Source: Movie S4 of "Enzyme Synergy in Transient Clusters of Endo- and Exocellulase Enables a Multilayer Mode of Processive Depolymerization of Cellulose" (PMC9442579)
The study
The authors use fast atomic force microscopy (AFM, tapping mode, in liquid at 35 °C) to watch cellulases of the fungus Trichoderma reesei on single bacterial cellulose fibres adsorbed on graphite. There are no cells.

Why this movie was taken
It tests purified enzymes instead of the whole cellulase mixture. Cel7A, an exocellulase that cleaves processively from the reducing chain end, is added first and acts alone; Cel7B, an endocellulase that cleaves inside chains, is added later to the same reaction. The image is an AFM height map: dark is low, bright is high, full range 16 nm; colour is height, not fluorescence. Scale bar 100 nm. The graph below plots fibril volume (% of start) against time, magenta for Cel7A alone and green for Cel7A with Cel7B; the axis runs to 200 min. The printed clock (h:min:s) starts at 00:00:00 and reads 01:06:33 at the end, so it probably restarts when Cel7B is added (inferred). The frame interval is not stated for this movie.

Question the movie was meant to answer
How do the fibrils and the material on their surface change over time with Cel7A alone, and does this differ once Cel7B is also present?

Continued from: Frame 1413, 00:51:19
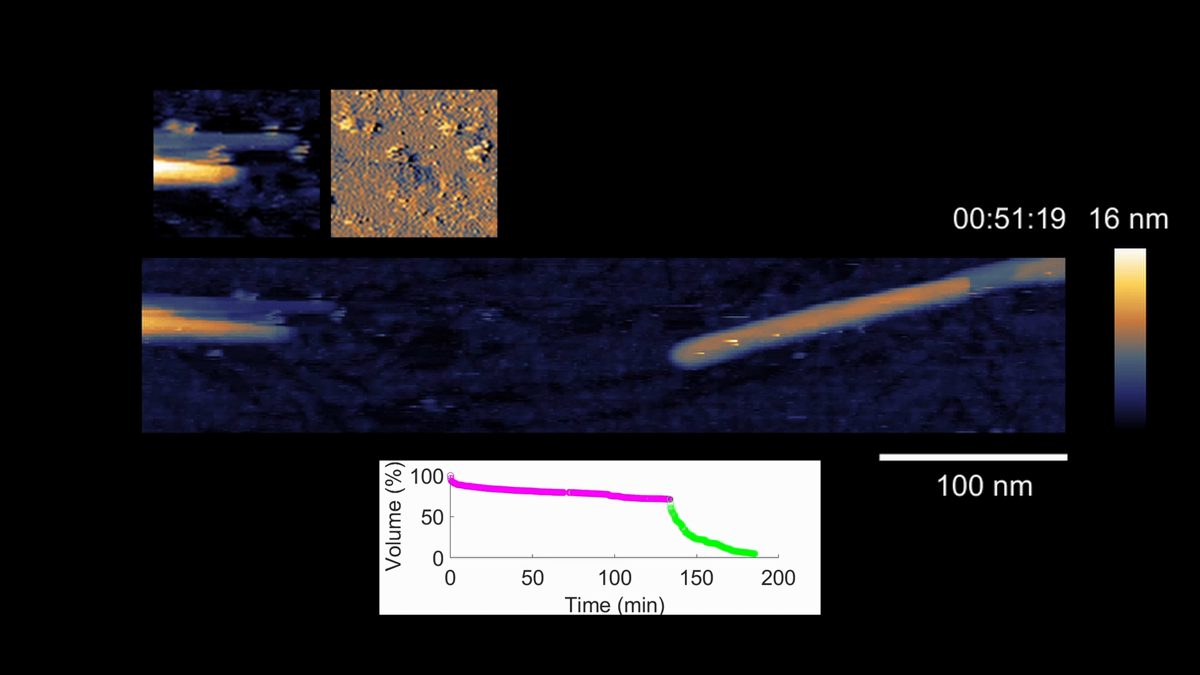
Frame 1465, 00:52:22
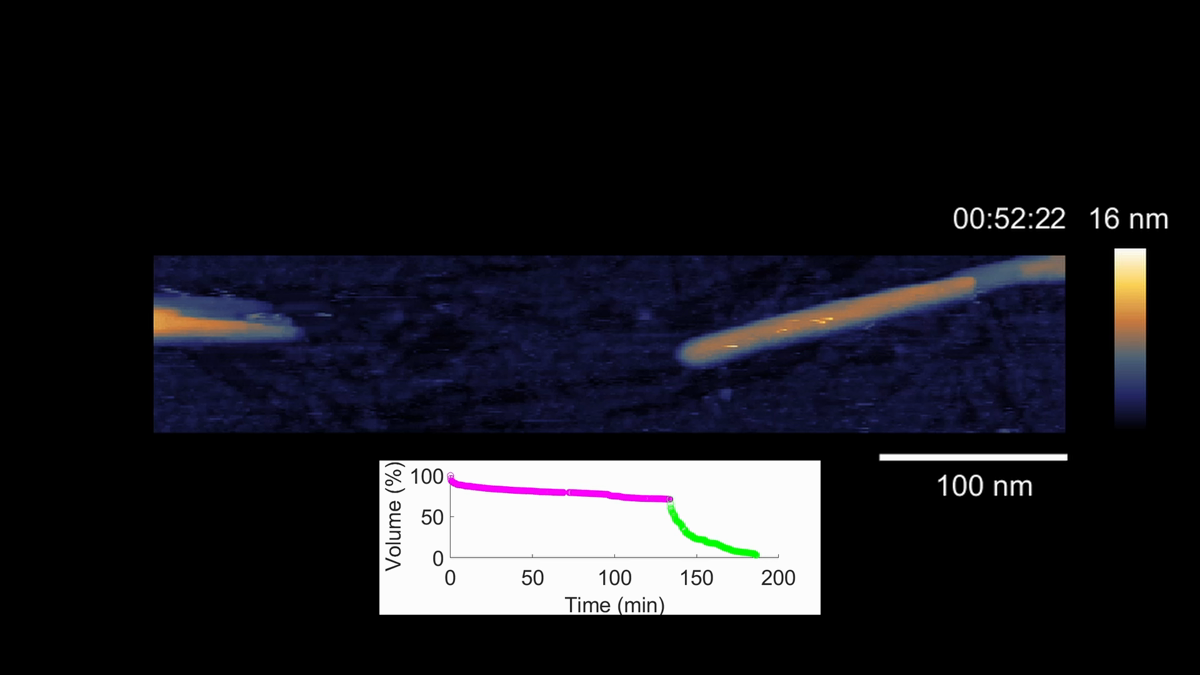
Cel7A and Cel7B have now cleared the end of the low layer beside the left block in one burst, after it had withdrawn only slowly for many minutes. Between 51:19 and 51:31 it loses roughly 40 nm, falling from well beyond the block's tip to an oblique front behind it. Bumps already stood at its tip and along the seam at 51:19, and the new front forms close to the seam bumps. Probably Cel7B opened chains there and several Cel7A molecules cleared the freed stretch. A loss of 40 nm in 12 s fits Cel7A's known speed, but a loosened piece could equally have detached.

Bumps then crowd the new front, which holds for the next 50 s as their number falls. Others ahead on the graphite come and go, as mobile enzyme or small remnants would. The block keeps its length, and bumps on the opposite shaft around 52:09 bring no lowering. Plotted volume slips from about 5% to 3–4%.

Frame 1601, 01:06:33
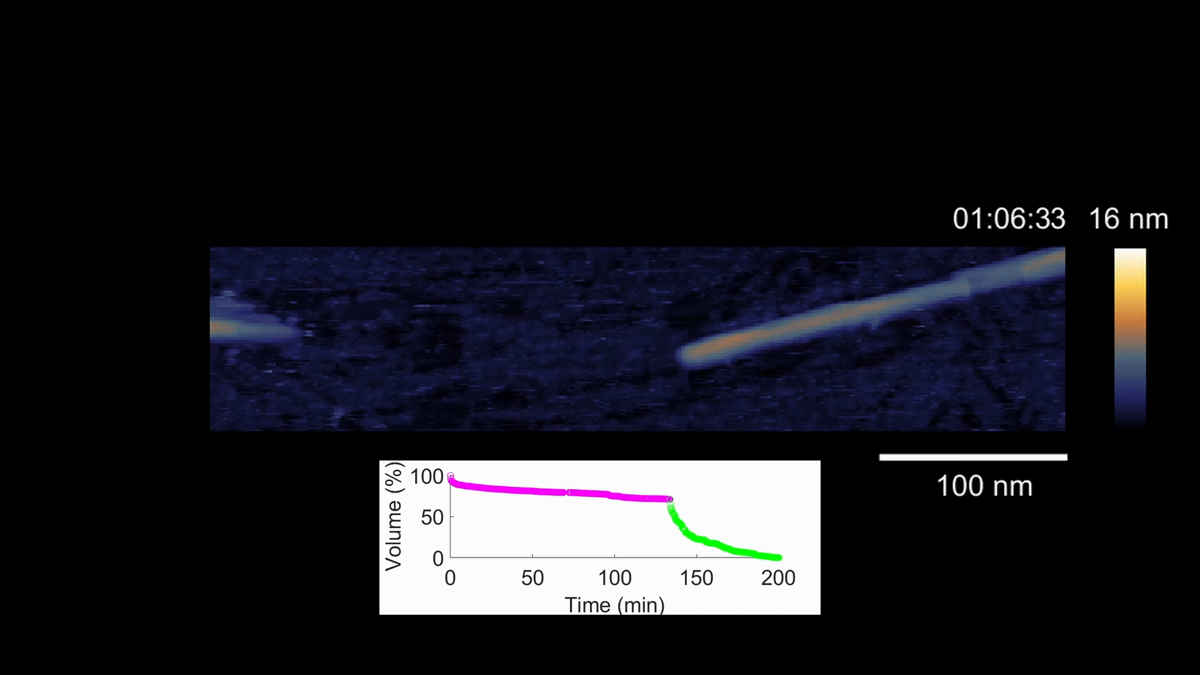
Cel7A and Cel7B are now thinning even the resistant cellulose from its sides and top, without a burst. The opposite fibril's shaft loses a few nanometres in height and narrows over these 14 min, until the step at its far end nearly levels with the low layer beyond. Its blunt end holds. The left block also sinks but keeps its tip, so its shrinkage is not only the advancing crop. Probably Cel7B opens chains at many places along the exposed surface and Cel7A removes them singly, so height falls while length does not. The left flank layer changes faster: its outer edge turns low and ragged between 01:04:15 and 01:06:33, with bumps on it.

Plotted volume reaches about 0% with both fibrils still standing several nanometres high, so zero does not mean complete digestion. Still, the visible contrast is clear: Cel7A alone slowed to near standstill, whereas with Cel7B weak spots cleared in bursts and packed fibrils eroded too.

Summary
Cel7A needs an accessible reducing chain end, whereas Cel7B cuts within accessible chains and makes new ends. Cel7A alone thinned the fibrils slowly: plotted volume reached 71–72% by about 134 min, but the fibrils that stayed in view lost only about 12% and almost nothing after 107 min. Loose strands, the small raised block behind the left blunt end and low shelves were lost, but the main fibrils kept most of their length.

After Cel7B was added and the clock restarted, plotted volume fell to about 55% by 01:28 and 30% by 10:14; the fibrils in view fell from about 88% to 63% of their starting volume by 10:14 and to about 18% by 01:06:33. The bridging fibril's branch was cleared by 05:39, then its top layer was lost by 07:44. Its free end retreated in bursts separated by pauses, and most of it was gone by 32:45. The left block lost its raised top by 20:39 and was breached at 22:45 and 28:47–29:25, and the opposite shaft lost an upper layer by 48:11. By 01:06:33 the remaining fibrils were lower, but not gone. Probably Cel7B supplied starting points that Cel7A used, since a shortage of them would explain Cel7A's near standstill.

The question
The movie answers the fibril part clearly for this field: Cel7A alone slowed to near standstill (both 00:00:00 frames), whereas with Cel7B loss accelerated and resistant fibrils thinned (10:14, 32:45, 01:06:33). The surface part is answered only partly. With Cel7A alone, particles came and went from about 59 min, usually one to five circled at a time with a brief peak of eight at 98 min, and did not steadily build up. With Cel7B, the graphite looked cleaner after about 5 min, and bumps repeatedly gathered and vanished at eroding sites. Height cannot identify them as enzyme or cellulose. The plot overstates the visible loss, and its 0% is not an endpoint. Without Cel7B alone or a second Cel7A dose, synergy is inferred.

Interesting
1. Bumps crowded the bridging fibril's tip before bursts (11:04–11:29, 19:24–19:49) and the left seam 13 s before its breach (22:32–22:45). Enzymes may need to gather on enough new ends. Confidence is moderate, because some clusters brought no loss. Simultaneous AFM and fluorescence with labelled Cel7A and Cel7B, including catalytically inactive Cel7B, could test this.

2. The opposite blunt end held its position to 01:06:33 while its shaft thinned, evenly and slowly from about 36 min. It may expose mainly non-reducing ends, or chains packed too tightly to enter. Confidence in its persistence is high, but low in either cause. Labelling reducing ends, or adding Cel6A, which attacks from non-reducing ends, could separate them.

3. Large losses began at a bent junction (05:26), a seam (22:32–22:45) and overlapping layers (45:04–48:11). Such sites may expose disordered chains to Cel7B. Confidence is moderate, and detachment could contribute. Defects mapped at high resolution before adding Cel7B alone, then Cel7A, would show whether they predict the breaches.

